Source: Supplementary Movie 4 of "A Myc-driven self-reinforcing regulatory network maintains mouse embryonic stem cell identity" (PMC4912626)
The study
The authors ask what Myc transcription factors do in mouse embryonic stem cells (ESCs). They use R1 ESCs carrying MycER, a Myc fusion protein activated by the drug 4-hydroxytamoxifen (OHT), and compare cells grown with the growth factor LIF, with OHT instead of LIF, or with neither after an earlier OHT period.

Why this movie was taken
It belongs to a set of live recordings used for single-cell tracking under these conditions. Here MycER ESCs are grown with OHT and without LIF. The nuclear marker is fluorescent histone H2B (chromatin): mCherry in the caption, eGFP in the methods. Single greyscale panel, 20× objective. The methods state one image every 20 min for 48 h at 37 °C; the file has 124 frames, with no clock or scale bar visible in the frames supplied.

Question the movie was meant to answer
How do individual cells divide, survive and arrange themselves over time in this condition?

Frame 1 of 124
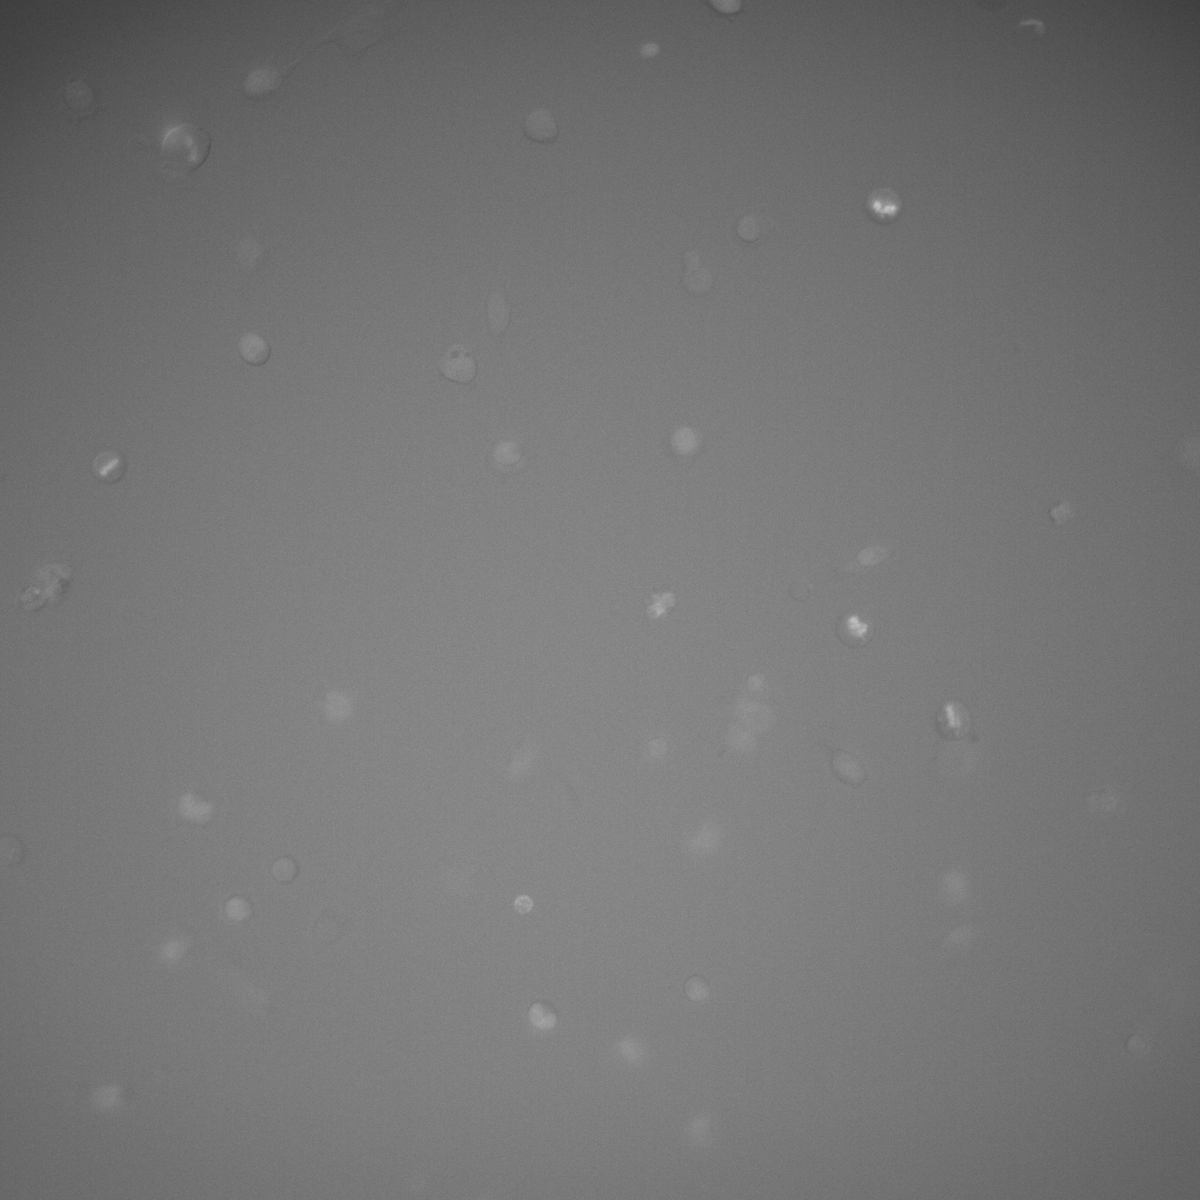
Mouse ESCs normally self-renew under LIF, which signals through JAK–STAT3 and helps sustain Myc. Here LIF is absent and OHT activates MycER instead. From other work, ER fusions are held inactive by Hsp90-containing complexes until OHT binds; freed MycER can then pair with Max and drive genes for growth and division. The experiment asks whether this activity alone keeps individual cells cycling and alive, and how their progeny arrange themselves. H2B, built into nucleosomes, shows smooth nuclei in interphase and compact, bright chromatin in mitosis or in dying cells.

The population is starting out sparse and mostly as single cells, probably soon after plating: many are round, a few are elongated or carry thin processes, and several lie out of focus, as if not yet settled at one level. ESC colonies have not formed, although a few cells sit close together. Some cells are already dividing: two rounded cells hold bar-like chromatin, consistent with metaphase plates seen edge-on. Others have bright, clumped chromatin that could be prometaphase or early death, which one frame cannot separate. A small, bright, sharply rimmed body is probably a shrunken dead cell. H2B brightness varies widely, reflecting expression and focus as well as compaction, so dim cells are not necessarily unhealthy.

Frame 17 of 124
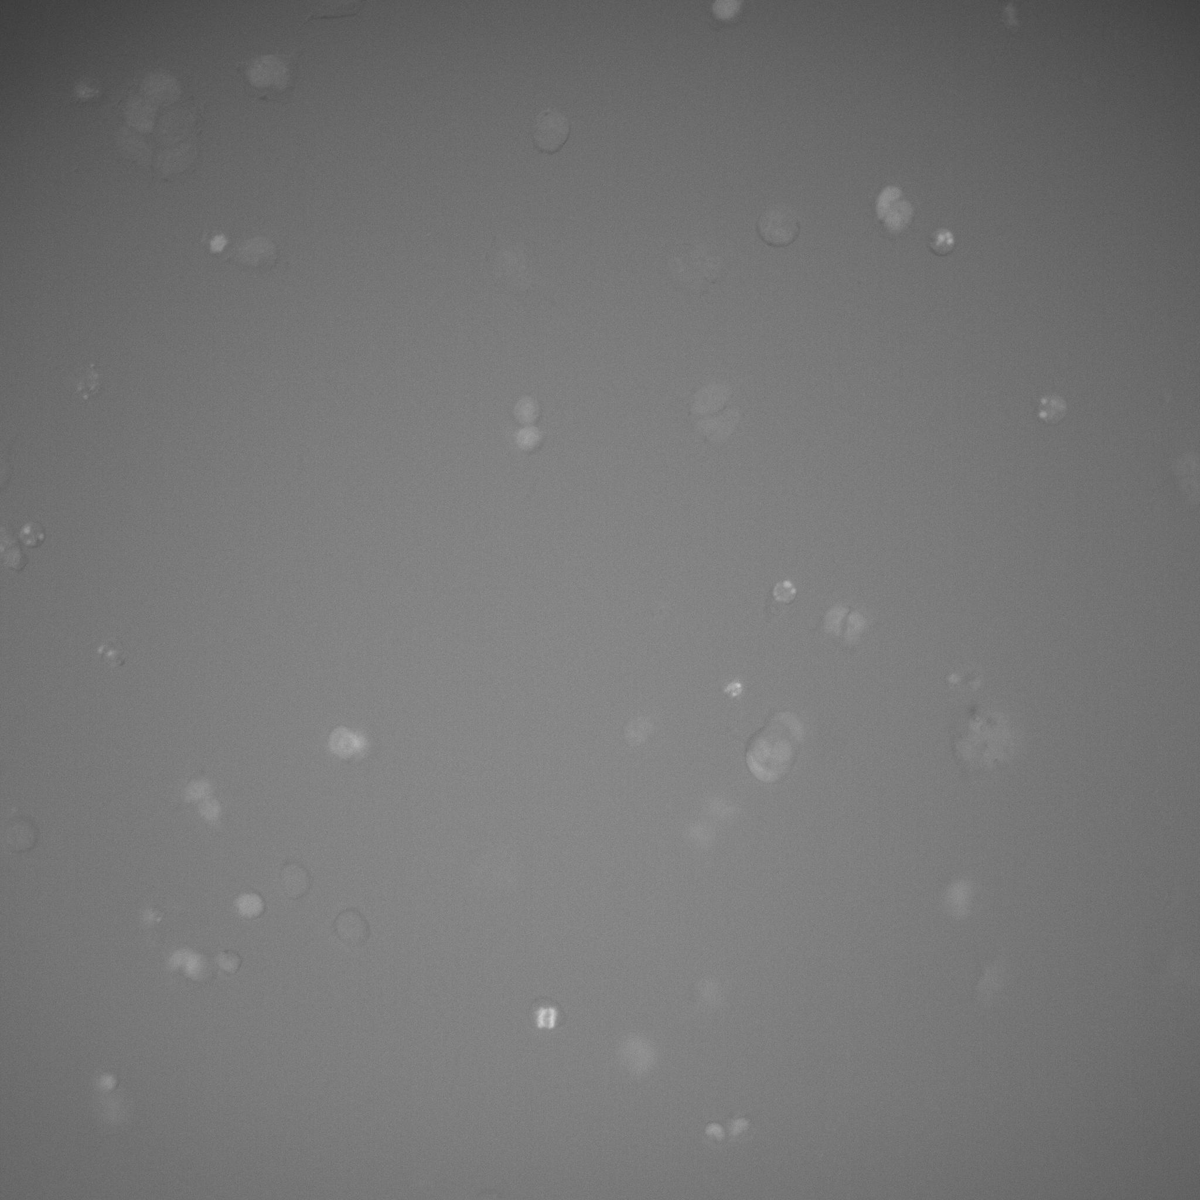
The MycER cells keep cycling without LIF, and their progeny begin to form small clusters. Over about 5 h, two of the cells with clumped chromatin in the first frame each resolve into paired daughter nuclei, so they were in mitosis rather than dying. Those daughters stay pressed together, probably through E-cadherin, which holds ESC colonies together in other work (PMC1762325). New cells also enter division: one nucleus that stayed in interphase for most of the interval now shows two parallel chromatin plates, an anaphase in which sister chromatids have just been pulled apart. Elsewhere a metaphase plate has given way to two nuclei stacked across its axis.

Death runs alongside, and it can follow a completed division. One metaphase plate seen in the first frame gave two daughters, but within about two hours both had probably become round cells with beaded chromatin, consistent with apoptosis; one still persists. Other small cells hold similar beads for hours without splitting. Active Myc can sensitise cells to apoptosis in other systems (PMC9363429), but plating stress or missing LIF could also explain these losses; this movie alone cannot separate them.

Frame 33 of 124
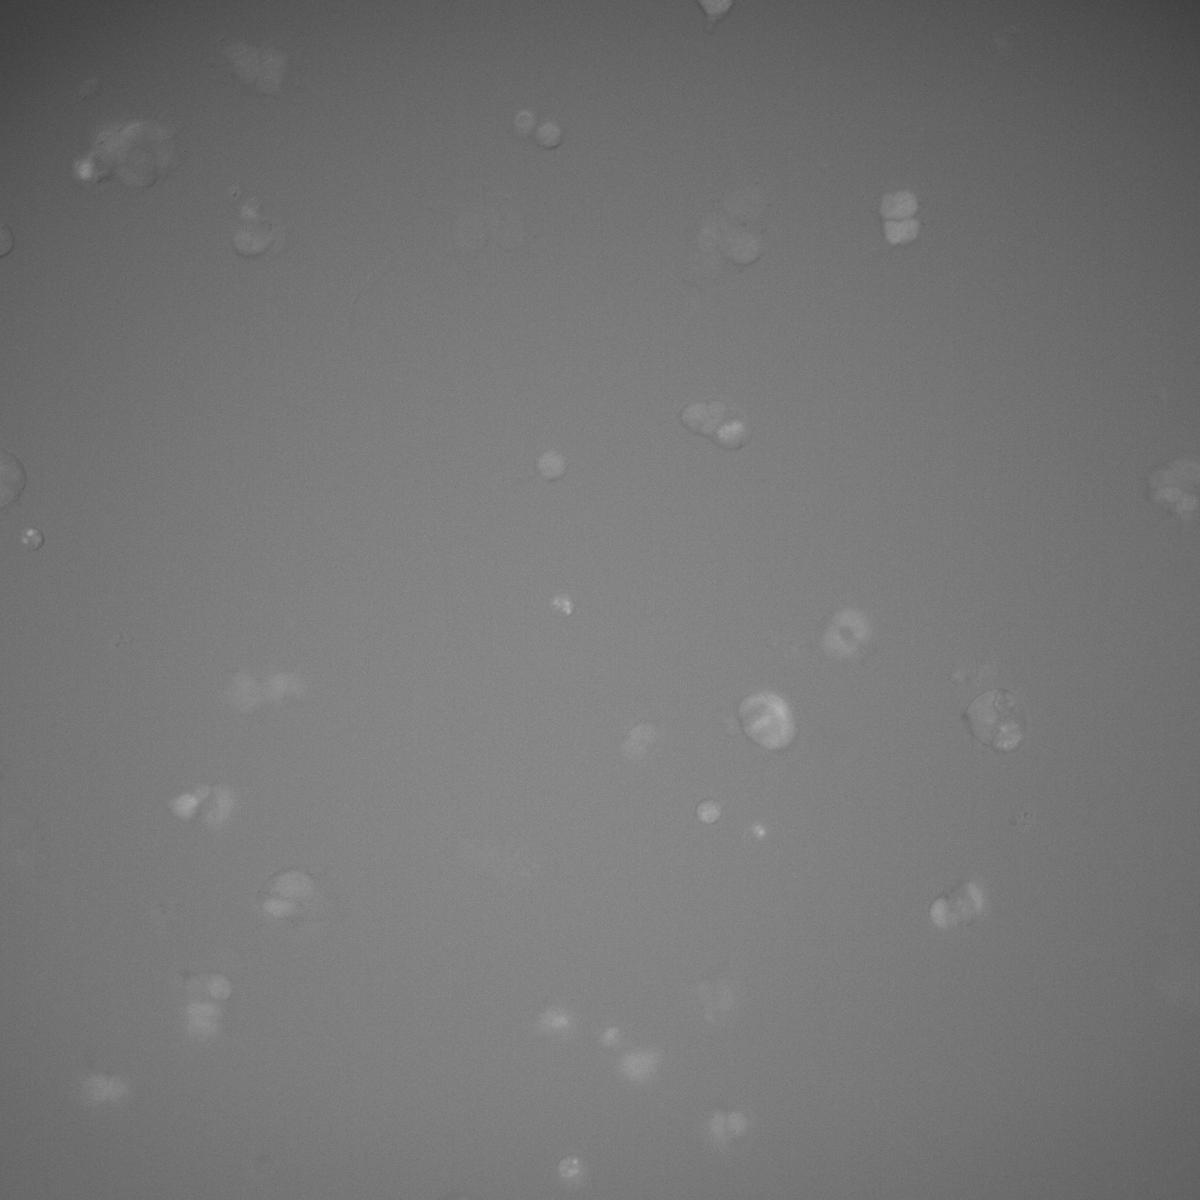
The MycER cells are building small, tight clusters, by dividing and by contact. The two can combine: below the compact, multicellular cluster a dim H2B cell moved up to a bright one, and the two formed metaphase plates and divided within about 40 minutes of each other, giving a short row of four nuclei with the bright ones at its ends. That row is probably not clonal, and neither is another cluster, where a bright cell moved against a dim neighbour and now shares its outline. In a pair that had stayed in interphase, one cell divided first and its partner's chromatin is condensing about an hour later.

Sisters can also part and return. One cell divided about two hours ago, its daughters moved apart, and they have just come back into contact.

Fates can diverge between sisters. The anaphase daughters stayed pressed together for over four hours, then only one smooth nucleus remained in place; a cell with beaded chromatin drifted past, but whether it is the missing sister is unclear. Another pair separated, one nucleus staying smooth while the other became small and clumped, probably apoptotic. Active MycER therefore does not protect every cell. Several beaded bodies have gone, while one remains.

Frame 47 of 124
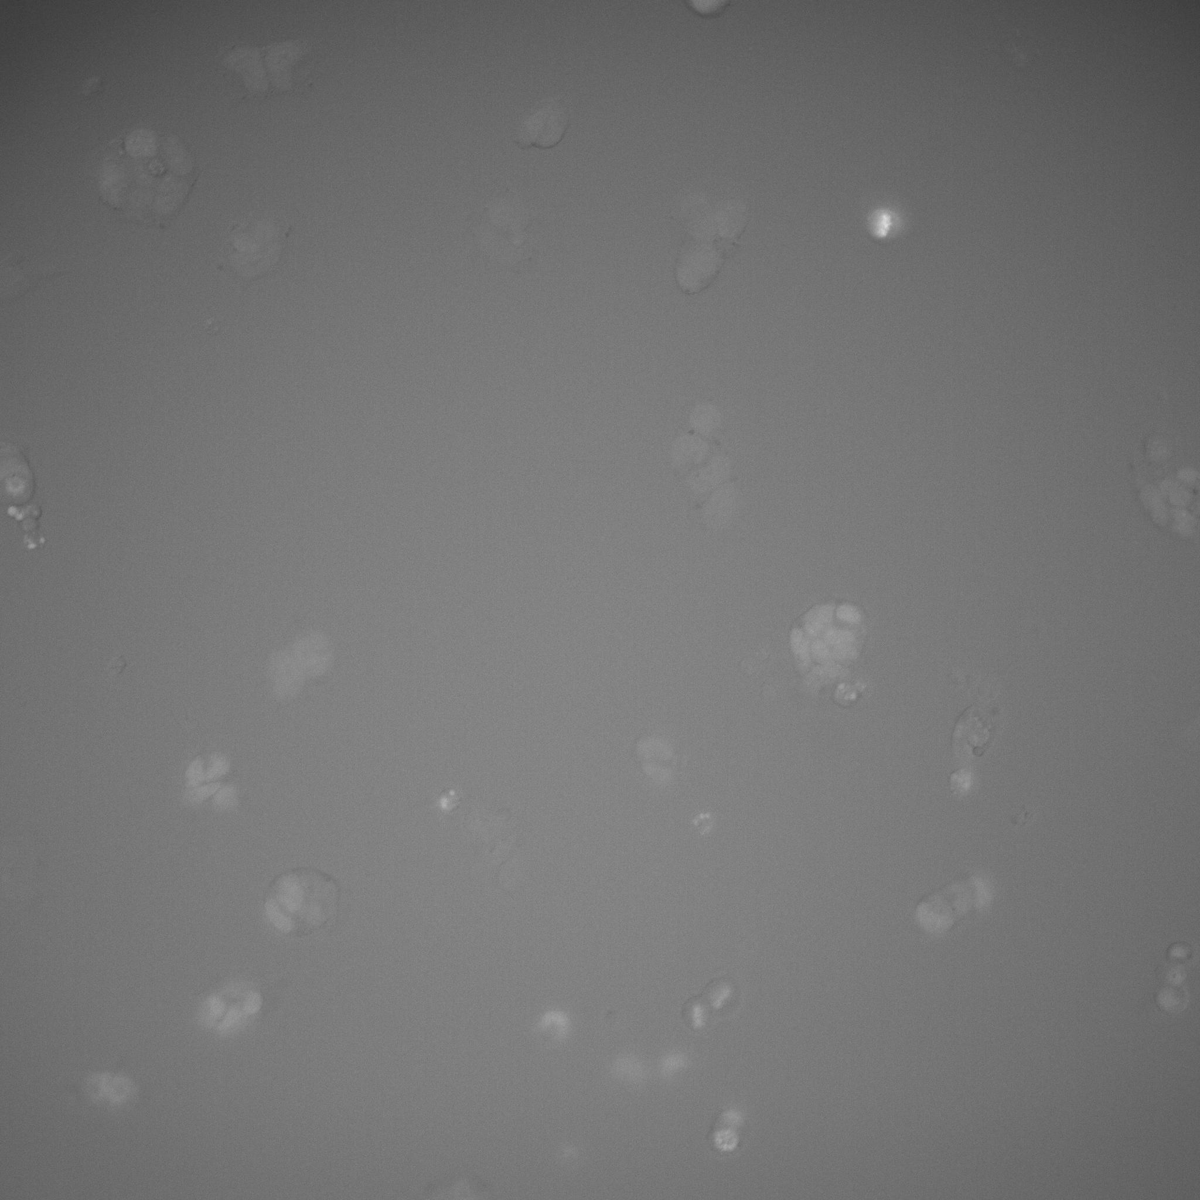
The MycER cells are now enlarging colonies by merging as well as dividing, which strengthens the earlier case that some clusters are not clonal. Two compact groups, one containing a metaphase plate just beforehand, met and within an hour or so became a single rounded mass. Metaphase plates then formed inside it, so joining did not stop the cycle. Strong cell–cell adhesion, probably through E-cadherin, would explain the rapid compaction.

The bright pair that has stayed together since the first hour has re-entered mitosis: one sister formed a metaphase plate while the other was still in interphase, and the second condensed about 20 minutes later. Their mother divided in the first hour, so this cycle took about 14 h, assuming one image every 20 minutes; other work gives 11–14 h for mouse ESCs in serum and LIF (PMC6541595). Two other touching cells, both in interphase just before, now show edge-on metaphase plates, and another touching pair divided about 40 minutes apart and is now a four-nucleus group. Probable sisters thus tend to divide close together.

Loss continues, notably among isolated cells: one smooth, round nucleus has become beaded, consistent with apoptosis, and a fragmenting cell sits against the merged colony. Contact may favour survival, but isolated cells may simply have been less healthy.

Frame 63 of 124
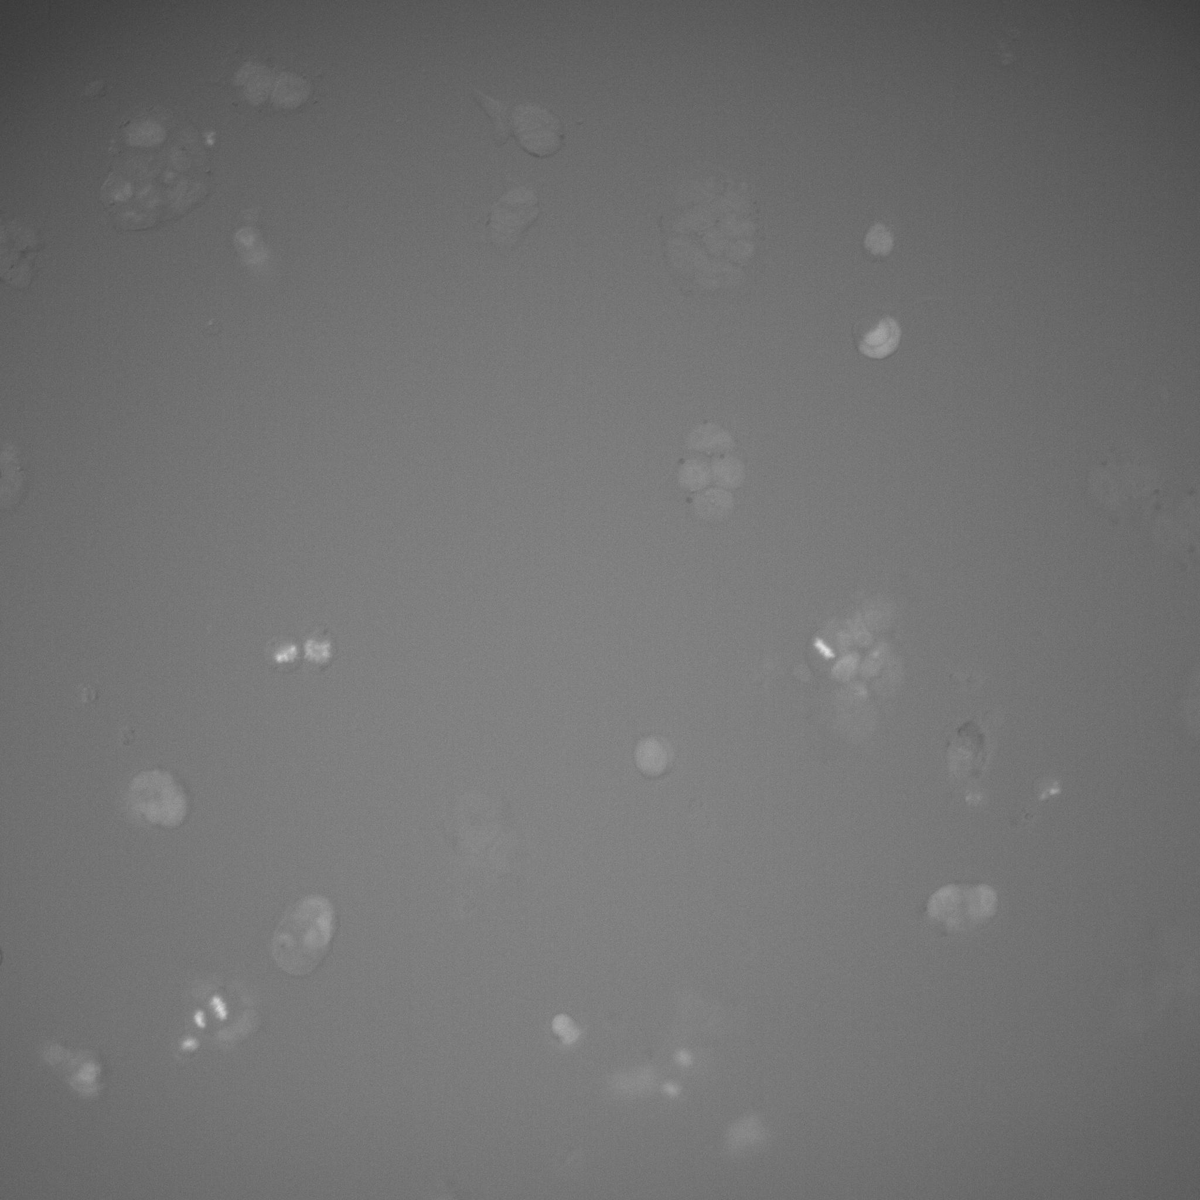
The MycER cells are still cycling about 21 h into the recording, and mitosis is now reshaping clusters as well as enlarging them. A touching pair stayed in interphase for most of the interval, then condensed its chromatin about 20 minutes apart. These cells are sisters: their mother divided about 12 h ago, and they had separated briefly before rejoining. The surviving daughter of the early anaphase has also divided, about 14 h after its birth; its chromatin stayed condensed for between one hour and 100 minutes, and its daughters remain pressed together. The long-lived bright pair became four nuclei; three compacted into one smooth cluster while the fourth stayed apart.

One smooth, mixed cluster briefly broke into separate round cells when its two bright neighbours condensed together and divided, then re-formed a compact mass within an hour. Mitotic rounding probably loosened contacts that adhesion and cortical tension then restored. A four-cell group also tightened without an obvious division. The merged colony, by contrast, has become looser and more lobed, yet contains a metaphase plate, so compaction is not permanent and is not required for division.

A long-lived beaded cell has disappeared, probably the end of its apoptosis.

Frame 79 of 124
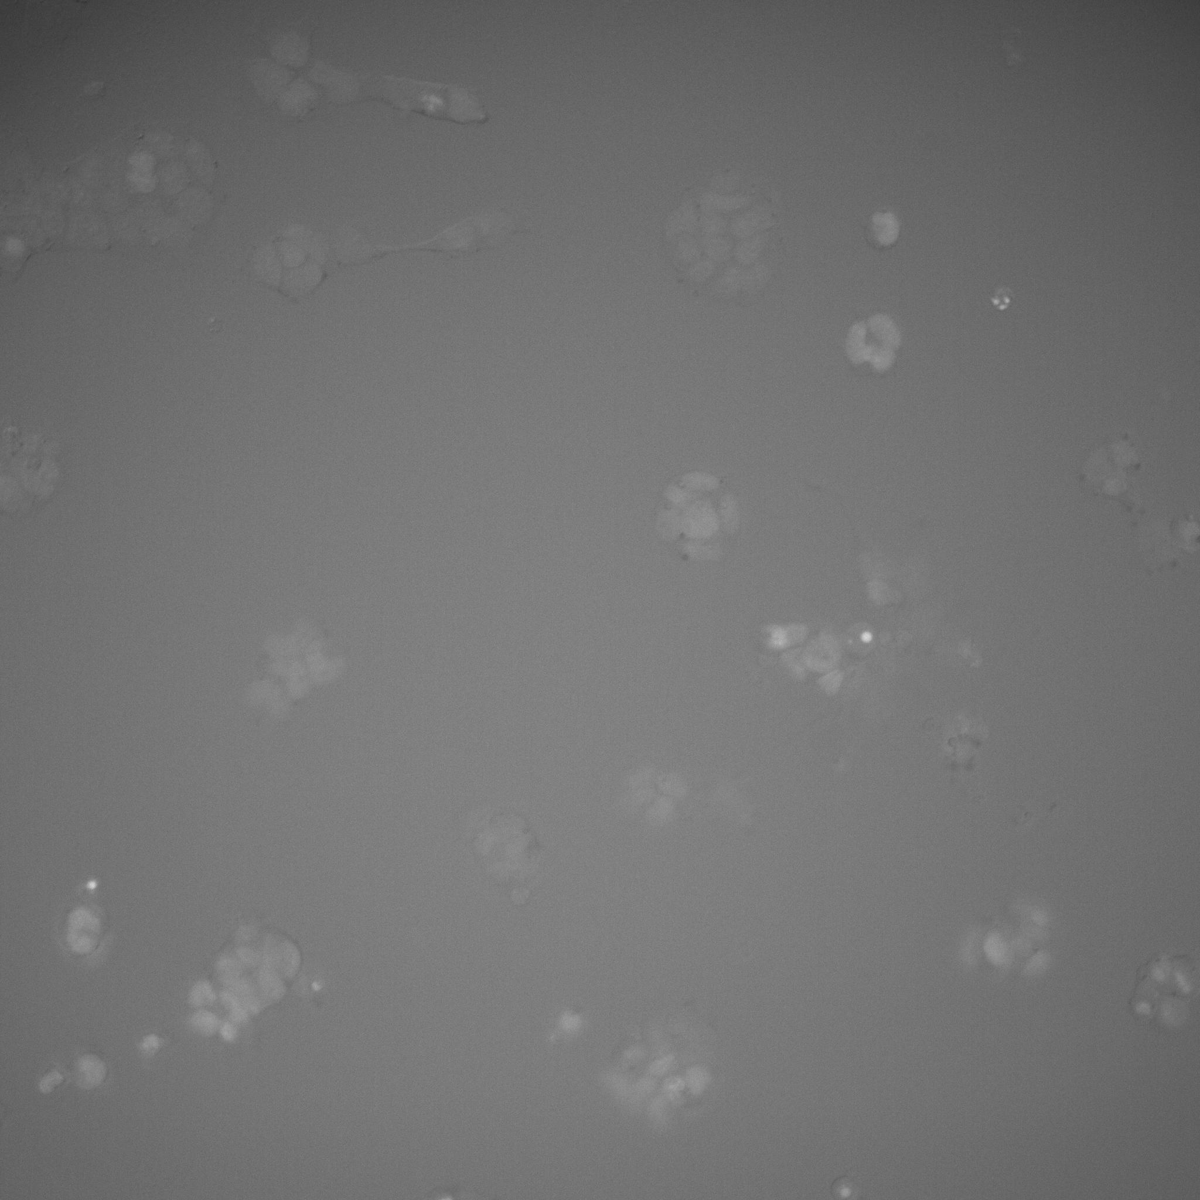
The MycER population is now shifting from pairs and small groups to multicellular colonies, through repeated division and further merging. The touching pair with condensed chromatin became four nuclei within an hour, confirming that both cells were in productive mitosis and supporting near-synchronous cycles. The four-cell group has gained nuclei yet stayed rounded, so its adhesion kept pace with growth.

The colony with metaphase plates met its smooth neighbour about halfway through the interval. A new metaphase plate then formed in the joined mass, which remains lobed, so remodelling after contact is slower here than in the earlier merger.

Death also occurs within groups: one small cluster shed a cell whose chromatin went from smooth to beaded to a single dense spot, probably apoptosis, while another member formed a metaphase plate. Contact therefore does not guarantee survival.

Two cells stretched into long, thin shapes reaching clusters. They may be migrating or differentiating without LIF; H2B cannot tell which.

